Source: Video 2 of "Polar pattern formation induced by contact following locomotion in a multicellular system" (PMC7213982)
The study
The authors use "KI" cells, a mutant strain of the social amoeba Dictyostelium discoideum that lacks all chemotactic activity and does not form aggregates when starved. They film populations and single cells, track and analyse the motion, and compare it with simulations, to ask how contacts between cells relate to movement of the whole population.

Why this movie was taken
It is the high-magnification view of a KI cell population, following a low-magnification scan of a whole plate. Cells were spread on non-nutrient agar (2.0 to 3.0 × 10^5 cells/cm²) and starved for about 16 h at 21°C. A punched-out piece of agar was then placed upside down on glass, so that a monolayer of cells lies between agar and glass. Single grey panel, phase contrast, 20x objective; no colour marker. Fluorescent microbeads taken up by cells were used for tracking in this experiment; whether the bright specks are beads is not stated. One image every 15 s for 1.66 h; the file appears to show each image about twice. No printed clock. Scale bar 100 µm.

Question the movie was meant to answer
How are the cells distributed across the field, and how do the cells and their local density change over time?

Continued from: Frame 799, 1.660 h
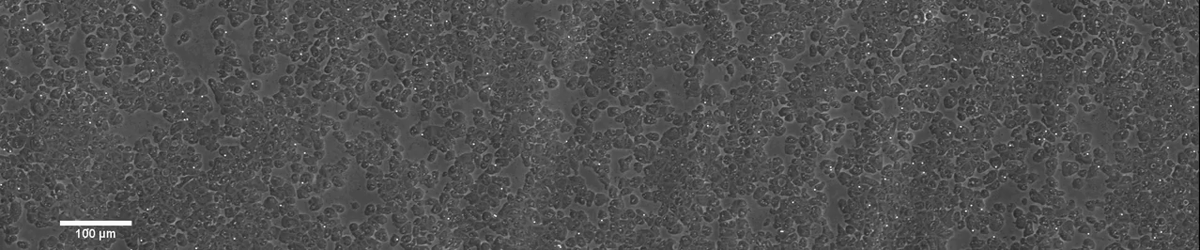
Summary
Starved KI amoebae crawl between agar and glass, probably by actin-driven pseudopods, and meet mainly through contact. From 0 to about 0.37 h they move as a loose sheet with no common heading, in which gaps open and close within minutes. A dense front then enters from one side, and its rear boundary appears at about 0.52 h, showing a finite band. The band crosses the roughly 1.65 mm field at about 31 µm/min and stays some 300–400 µm deep. Inside it most cells stream the same way at about 20 µm/min, slower than the band. Loose cells therefore join its front and packed cells fall out of its rear, so its form outlasts its membership. The front leaves near 1.21 h and the rear near 1.4 h. Cells then return to uncoordinated crawling until 1.660 h, with more bare ground than before and no second band, mound or stream. Contact probably aligns band members, perhaps by cells following their neighbours. The frames do not resolve the contacts or show the molecules involved, but a companion movie of cells lacking the adhesion protein TgrB1 shows no band and no coherent drift, and sparse KI cells in another form head-to-tail files. In earlier work, similar travelling structures took in cells at the front, left cells behind, and did not need extracellular cAMP (PMC3725511).

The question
The movie answers the question clearly for population density and largely for cell motion. The cells are unevenly distributed: a loose, patchy monolayer (0.000 h) is crossed by one compact band with two edges (0.545, 0.707 and 1.111 h), then becomes loose again (1.660 h). Local density rises as the front arrives, stays high for roughly ten minutes and falls as the rear passes. Refractile specks, most probably carried in cells, show that motion changes with density. Outside the band they travel in all directions with no net drift. Within about 40 µm of the packed zone they begin to turn with it, inside it about 80–85% move forward at more than 10 µm/min, and the shared drift fades within 100–150 µm behind the rear. A typical member probably stays in the band for about 20 minutes. Most outlines are lost there, so exact cell counts and residence times need labelled cells. One band cannot show whether bands recur.

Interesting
1. Alignment changes more than speed. Moving specks cover ground at about 17 µm/min in the loose sheet and 21 in the band, but only the band has a common heading. The band outruns its members, so if cell number is conserved, drift at 18–20 µm/min behind a 31 µm/min front would pack them roughly 2.5-fold. Sure of the motion, moderately sure of the packing. Test: count labelled nuclei across the band.

2. A few cells are not carried. Some rounded, ring-like cells stay put or move in bursts while packed neighbours stream past, and about 4% of tracked specks are nearly still. Packing alone therefore does not carry a cell; grip or polarity may decide. Sure of the motion, unsure of the cause. Test: track sparse labelled cells with an actin reporter, and vary substrate adhesion.

3. Crowding and speed do not suffice. After the band, cells crowd locally (1.614 h) and still crawl at about 15 µm/min (1.660 h), yet no front forms. Bare ground is about three times as extensive as before, so the field may have become too sparse, or a band may need alignment across a larger group. Moderately sure. Test: concentrate cells into strips, with and without imposed alignment, and repeat with adhesion mutants.

